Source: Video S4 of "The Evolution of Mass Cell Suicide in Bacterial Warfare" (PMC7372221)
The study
Some Escherichia coli strains carry plasmids encoding colicins, protein toxins released through a lysis protein encoded in the same operon. The authors expose cells to a competitor's DNA-damaging colicin and follow the fate of single cells by time-lapse microscopy.

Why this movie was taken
It is a control. The cells are E. coli BZB1011 wild type without any colicin plasmid, so they cannot make colicin or its lysis protein. They carry a reporter plasmid (pUA66-PcolE2::gfp) in which the colicin E2 promoter, controlled by the DNA-damage (SOS) response, drives GFP (green). Propidium iodide, which enters cells with a compromised membrane and binds DNA, is in the pad and would appear magenta. Cells lie on an LB agarose pad at 37 °C containing a 1% dilution of sterile supernatant from a colicin E8-producing strain. Single panel, phase contrast overlaid with fluorescence; one frame every 5 min for about 4 h; clock in h:min. Scale bar 10 µm.

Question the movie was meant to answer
How do reporter signal, growth and division, and membrane integrity behave over time in these cells under toxin exposure?

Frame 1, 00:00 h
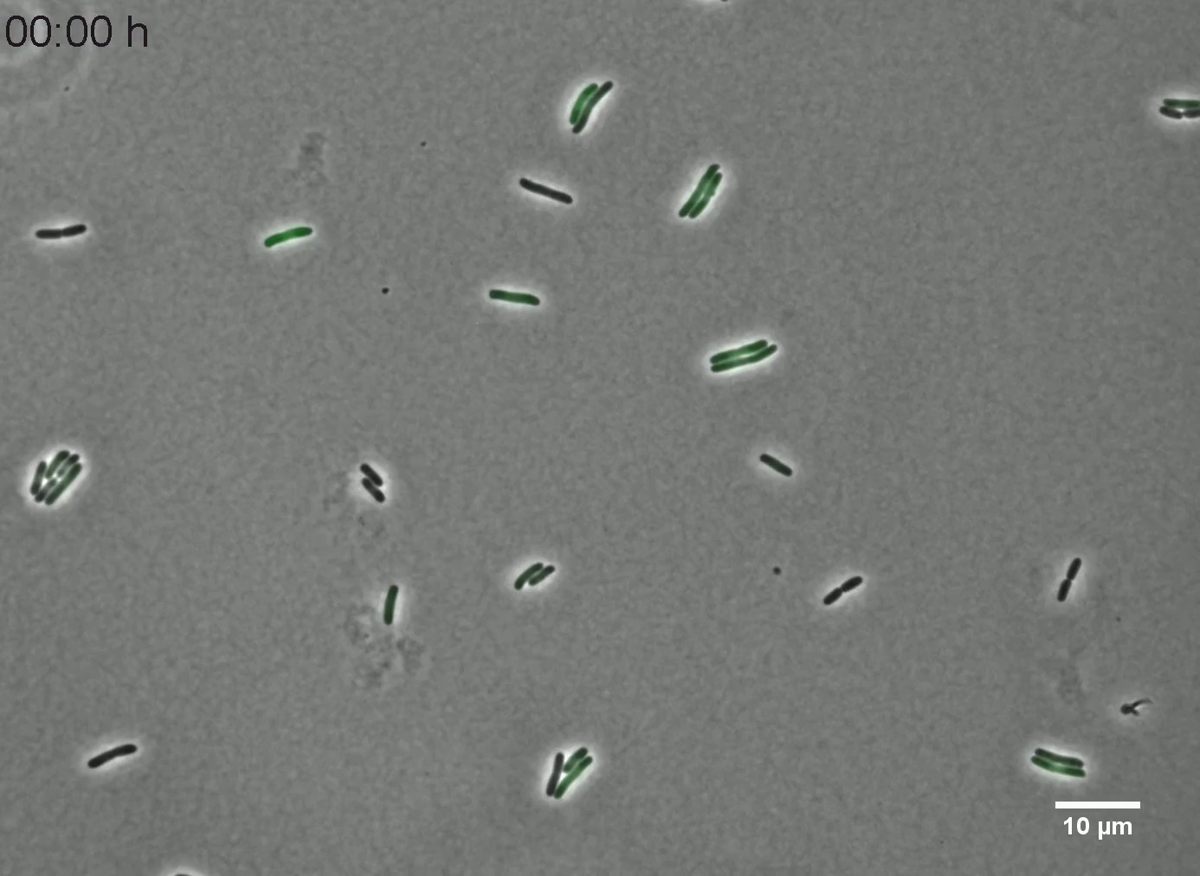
These E. coli carry a reporter for their own DNA-damage response. From other work, colicin E8 is a nuclease toxin that binds the outer-membrane receptor BtuB, is pulled in through the Tol system and cuts the chromosome; these cells have no colicin plasmid and so no matching immunity protein. Damage exposes single-stranded DNA, RecA assembles on it, and the repressor LexA cleaves itself, freeing SOS genes and, here, the colicin E2 promoter driving GFP. SOS also makes SulA, which blocks the FtsZ division ring, so damaged cells can elongate without dividing. With no lysis protein to make, the cells let us ask whether a strong response to damage by itself breaches the membrane, which propidium iodide would report.

At the start, the population looks intact and still able to divide: most cells are rods of about 4–6 µm, and several are pinched at midcell or lie as end-to-end daughters. Side-by-side groups are probably recent siblings. GFP is already uneven, clear in some cells and near absent in others, even within one group. That may reflect sporadic SOS activity, early toxin exposure before imaging, or differences in plasmid content. No cell shows propidium iodide, so membranes appear sealed.

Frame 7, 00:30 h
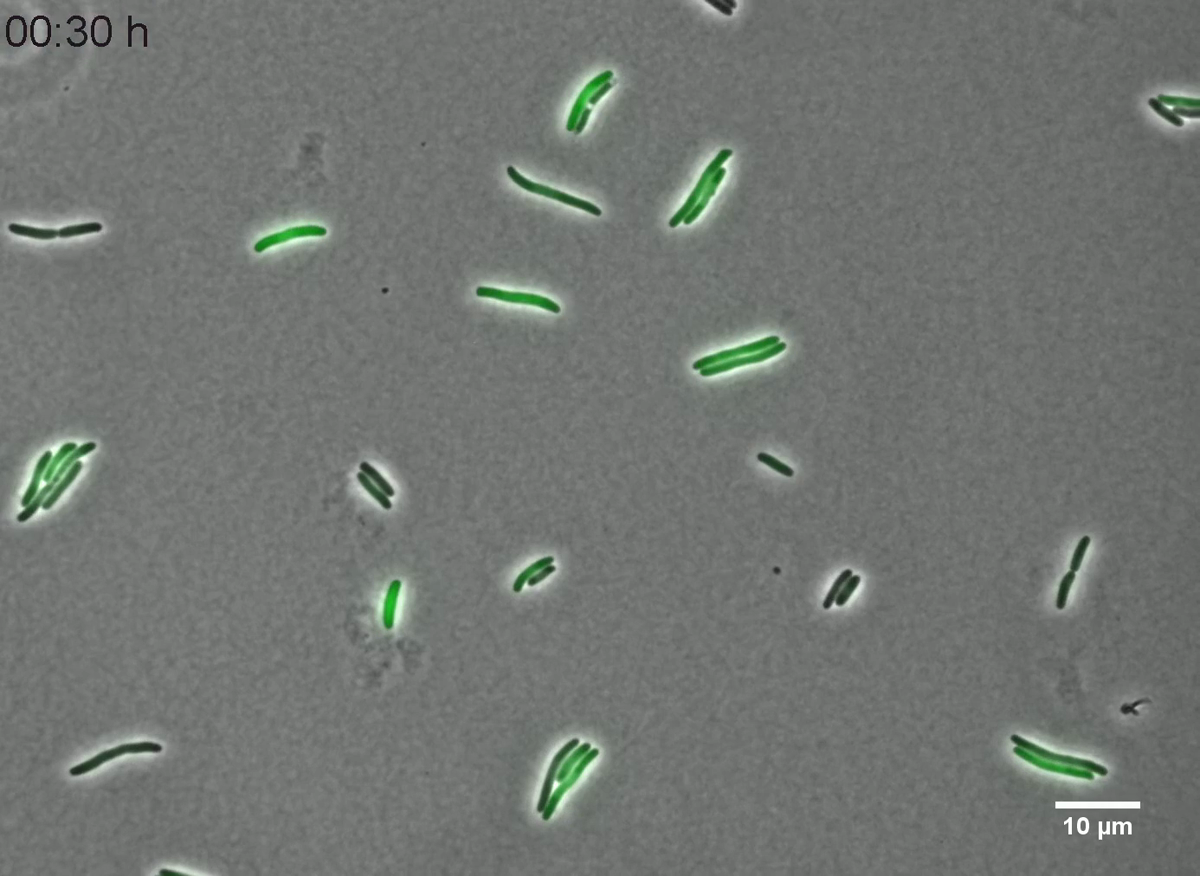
Most cells are now switching on the damage-responsive promoter while still building biomass. GFP climbs gradually and is strongest by 30 min. The signal rises even in cells that are elongating quickly, so synthesis must be outpacing dilution by growth. Several initially dim cells gain weak signal late, probably reflecting different times of toxin entry or damage, plus a lag for GFP to fold.

Growth and reporter output are not tightly linked. One dim rod nearly doubles, from about 6.5 to 12 µm, without visibly dividing, while a rod that only lengthens from about 4.5 to 5.5 µm becomes one of the brightest, perhaps partly from less dilution. Undivided long cells fit an early SulA block, but it is too soon to call them filaments. Division has not stopped everywhere: pairs already pinched at the start separate, two of them folding side by side. Another end-to-end pair pinches to less than half its flanking width by 00:20, then goes no further.

One cell already fails. The dim partner in a side-by-side pair near the top opens a phase-light gap across its middle at 00:25 and stops growing, probably cytoplasm retracting from the envelope. No cell takes up propidium iodide, so neither induction nor this collapse has visibly breached membranes.

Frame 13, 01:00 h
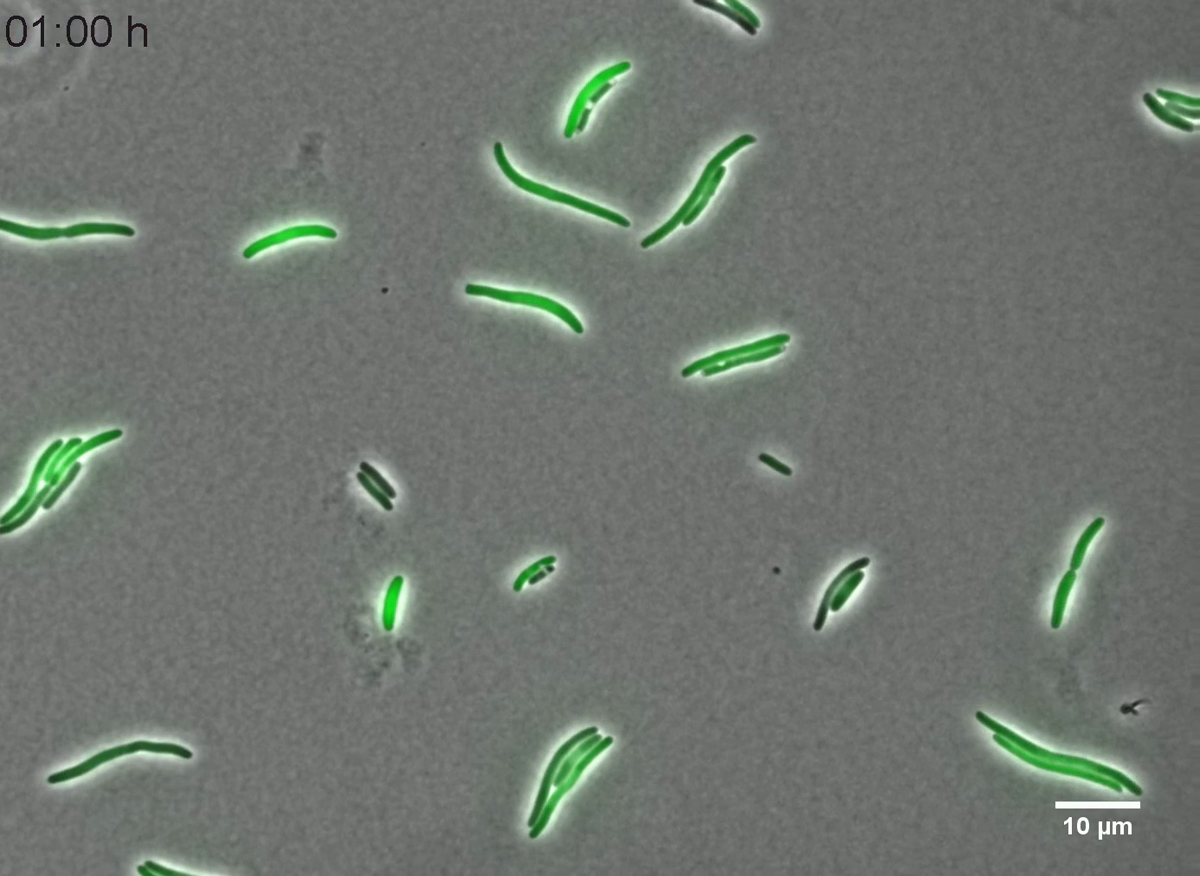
The SOS response now looks well established: many cells keep growing but no longer divide. One long rod goes from about 12 to 18 µm and another from about 12 to 21 µm, and I see no clear new septum splitting them. These can now be called filaments, which fits SulA holding back FtsZ. One started division even runs backward: the end-to-end pair whose pinch had stalled widens there from about half to three quarters of the flanking width while it elongates, as expected if the division ring is lost before the septum closes. The other end-to-end pair keeps its sharp pinch, and both its daughters elongate and brighten, so promoter output outpaces dilution.

Close neighbours diverge. In one side-by-side pair, a dim cell lengthens to about 10 µm while its shorter partner brightens, perhaps through unequal damage. A few short rods barely grow, and one stays dim, suggesting arrested growth or synthesis rather than absence of damage.

In two more pairs, the smaller or stalled member develops phase-light gaps, joining the cell that collapsed at 00:25. Cytoplasm retracting from the envelope is again likely. None takes up propidium iodide, so neither filamentation nor GFP induction has visibly breached membranes.

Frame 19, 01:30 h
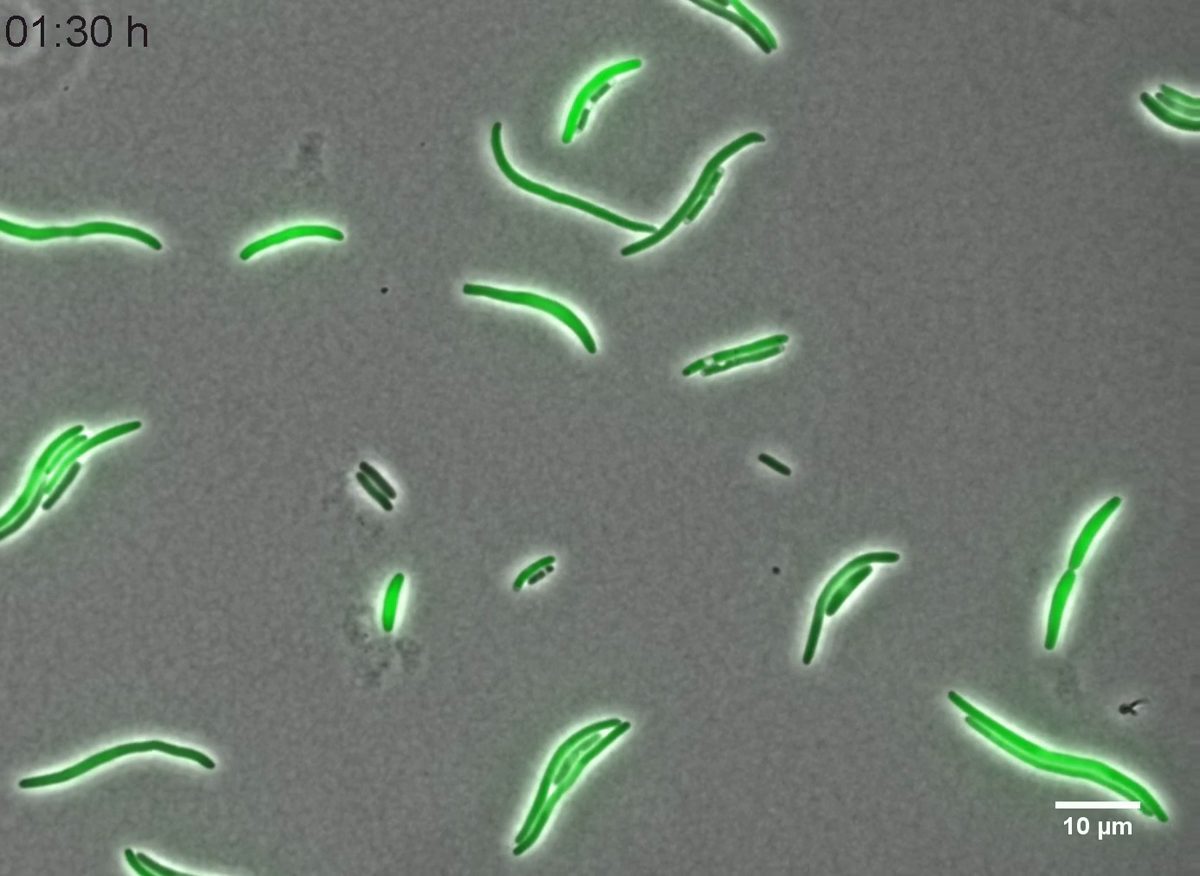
The population is splitting between cells that keep growing under SOS and cells whose growth has stalled. The fastest filaments extend from about 17–21 to 24–30 µm with no clear new septum, so envelope and protein synthesis continue while division remains blocked, consistent with SulA inhibition of FtsZ. The dim member of one close pair stretches from about 10 to 17 µm and only modestly gains GFP. Growth probably dilutes much of its reporter. Both cells of the end-to-end pair elongate and brighten strongly, so their promoter output still exceeds dilution.

Other cells, both bright and dim, barely lengthen, so reporter level does not predict growth. In one stalled side-by-side pair, the longer cell now develops a phase-light gap near one end without elongating, as its partner did earlier. Cytoplasmic retraction seems likelier than division, but phase contrast cannot settle it. Despite this, no cell shows propidium iodide: arrest and internal disruption are visible without detectable membrane breach.

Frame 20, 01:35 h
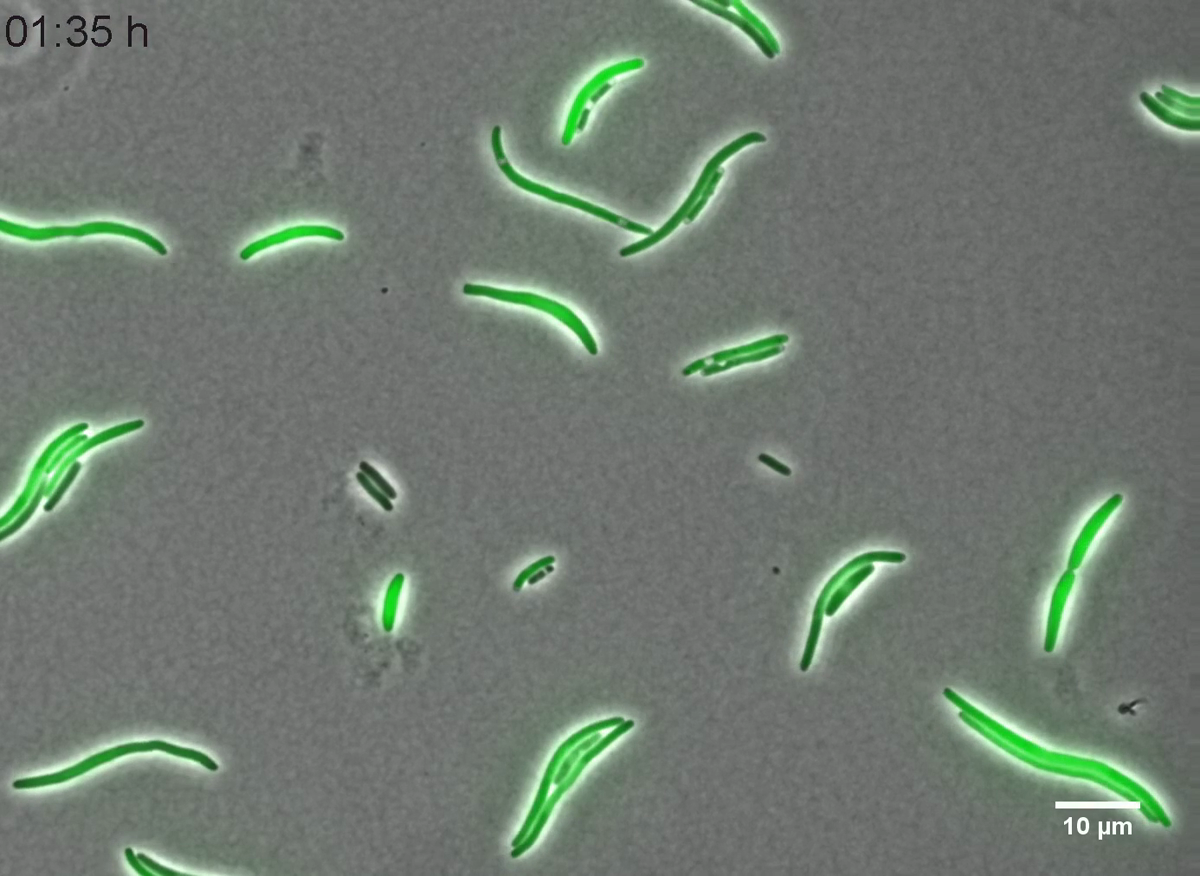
Internal failure now reaches a long filament, not only cells that stalled early. A dim filament of about 24 µm abruptly develops two phase-light gaps, each roughly 4 µm from a pole. It stops lengthening and looks marginally shorter, while other filaments gain about 0.5–1.5 µm. Earlier gaps appeared in short or stalled cells, so sustained growth under SOS does not guarantee survival.

The gaps probably mark cytoplasm pulling away from the envelope as turgor drops. Slight shortening fits that, although it is near the limit of what one interval can show. Late septation is less likely, because the gaps are pale breaks rather than constrictions. Chromosome damage may have eventually starved the cell of essential gene products, but the trigger is not visible.

The filament keeps its weak GFP and takes up no propidium iodide. Its contents have not escaped as in open lysis, so this looks like collapse within a still-sealed membrane. Cells that had already stalled show little change.

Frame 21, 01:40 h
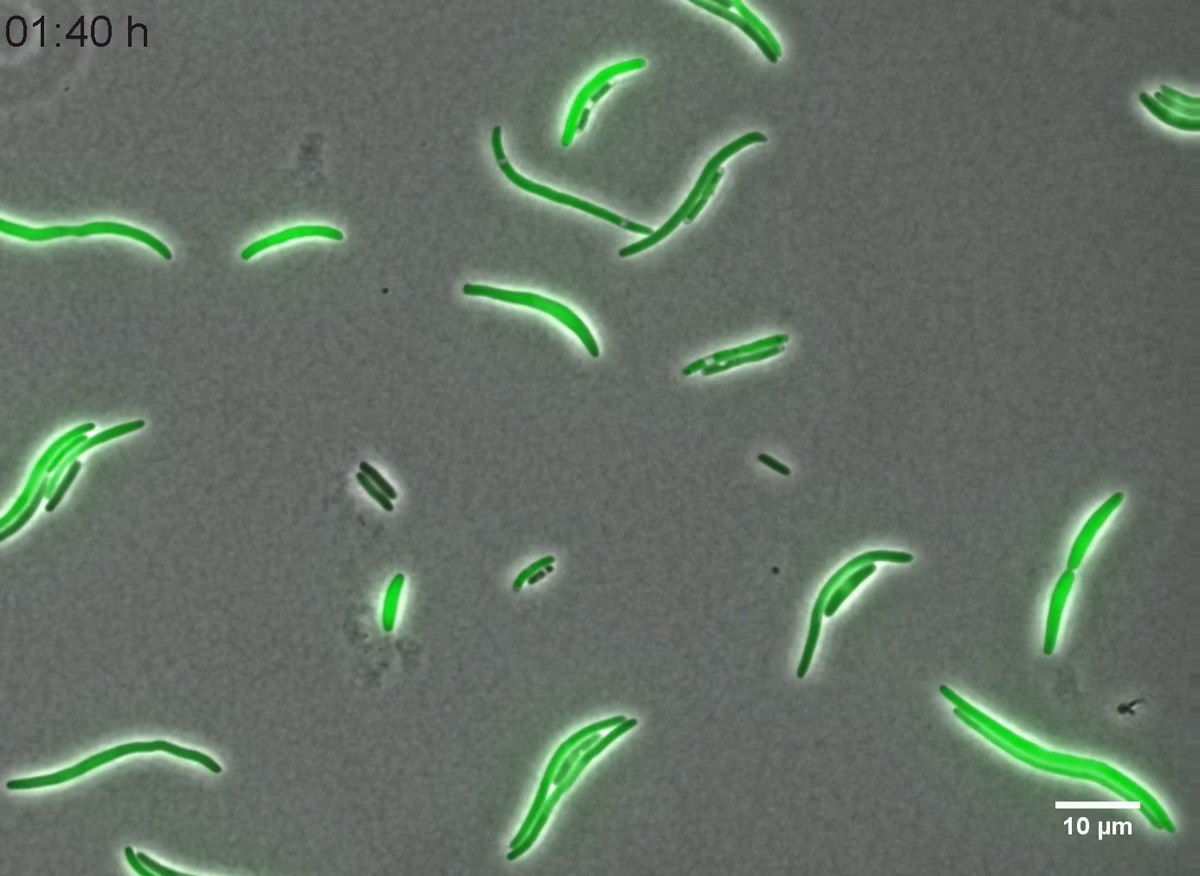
Growth continues in some SOS filaments while the failed filament stays arrested, so the two fates are diverging further. The dim filament beside a stalled short partner adds roughly 1.5–2 µm, and other long filaments gain about 1 µm, all without a clear new septum. Their envelope synthesis and turgor evidently persist, and the division block probably still holds.

The strongly bright end-to-end pair now adds only a few tenths of a micrometre, near the measurement limit. If this persists, it would suggest that high promoter output can continue or linger as growth falters; stable GFP reports past as well as current induction.

The collapsed filament keeps both gaps and its weak GFP without regaining length, which supports a lasting failure rather than a passing fluctuation. Neither it nor the earlier gapped cells show propidium iodide, so five minutes after that collapse the inner membrane still appears to exclude the dye.

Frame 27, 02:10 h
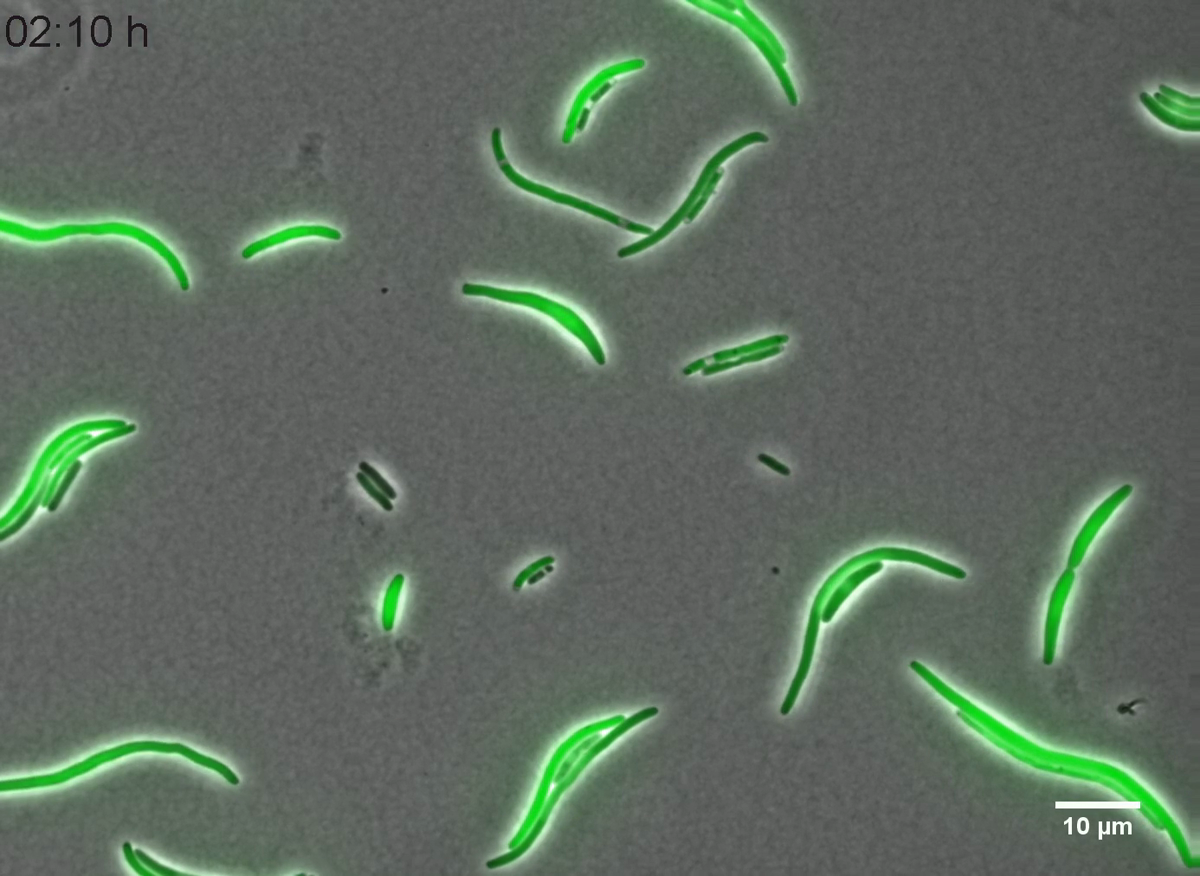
Growth under SOS is now concentrated in a subset of filaments, and division is still blocked in them. The dim filament beside a short partner extends steadily from about 22 to 33 µm with no clear septum and becomes brighter. Its GFP synthesis has therefore overtaken dilution, probably because damage signalling persists. In the long end-to-end pair whose pinch had been widening, the constriction is now gone and GFP runs smoothly across it, so that division was abandoned and the pair behaves as one filament.

The block is not universal. A bright rod that stopped elongating near 13 µm contracts slightly to about 12 µm and develops two faint transverse partitions, each seen as a local dip in GFP; at the one nearer the pole the cell also narrows by nearly a fifth. This looks like late, off-centre constriction or septation in a stalled cell, though no daughters separate.

In the brightest side-by-side pair, one filament pushes well past its neighbour at both ends while the other barely extends. The bright end-to-end cells each add only about 1 µm in half an hour, confirming slower growth rather than arrest. The long filament touching the collapsed one shows no measurable elongation despite lacking obvious gaps.

The collapsed filament keeps its gaps and GFP. No cell shows propidium iodide, so 35 minutes after that failure there is still no detectable membrane breach.

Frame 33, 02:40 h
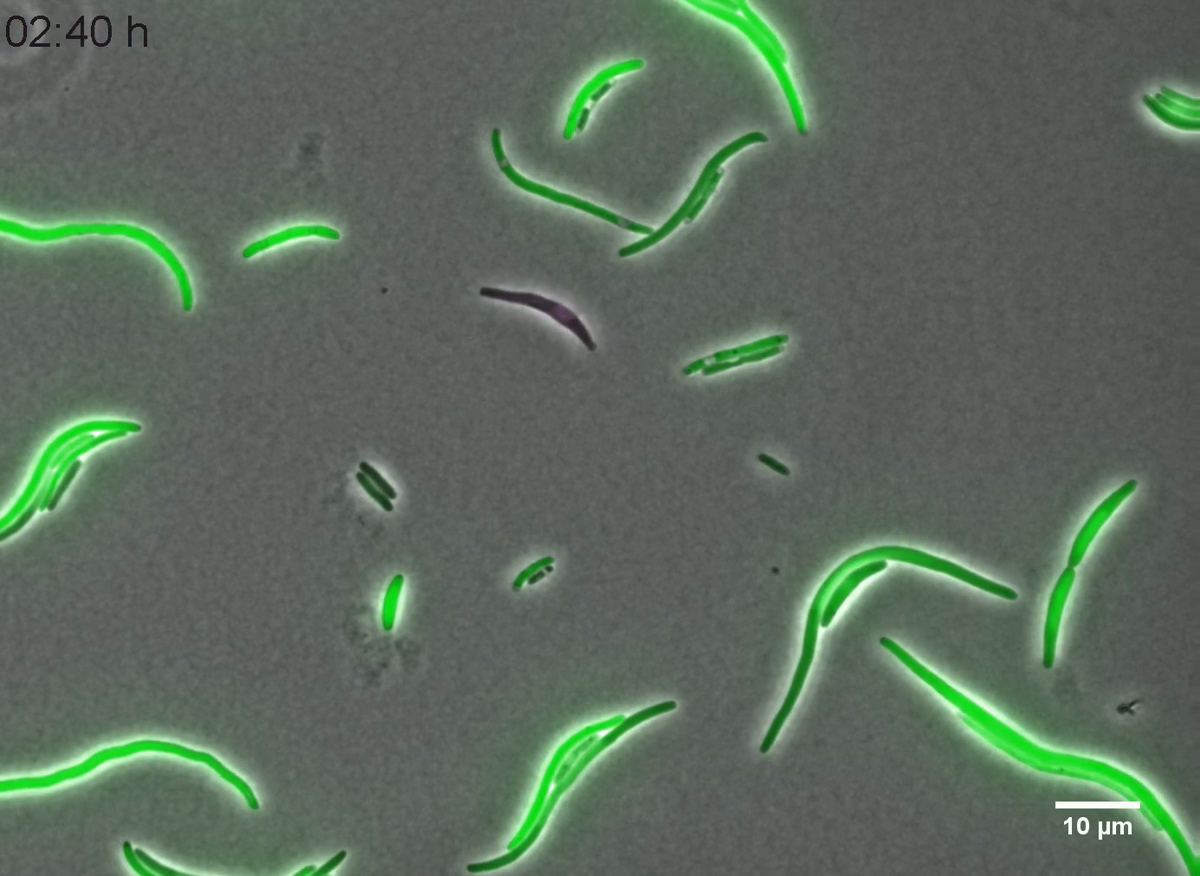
One cell now loses its membrane barrier although it carries no lysis gene, the first such failure here. In a GFP-rich filament of about 20 µm, already swollen along its middle, the cytoplasm contracts to about 15 µm by 02:15 as it draws back from both poles; the envelope shortens too, and GFP brightens, probably concentrated by water loss. At 02:20 a GFP-filled bulge stands out on its flank, probably membrane pushing through a local wall defect. By 02:25 almost all its GFP is gone while its neighbours keep theirs, so the protein leaked out rather than bleached. Propidium iodide is faint from 02:30 and strongest in the swollen region, probably where DNA remains. The body stays phase-dark, so not all contents escaped.

This breach is rare and is not simply the end of earlier collapse: the gapped filament keeps its GFP and excludes the dye after more than an hour. The filament beside the short partner grows from about 33 to 44 µm, still without a visible septum.

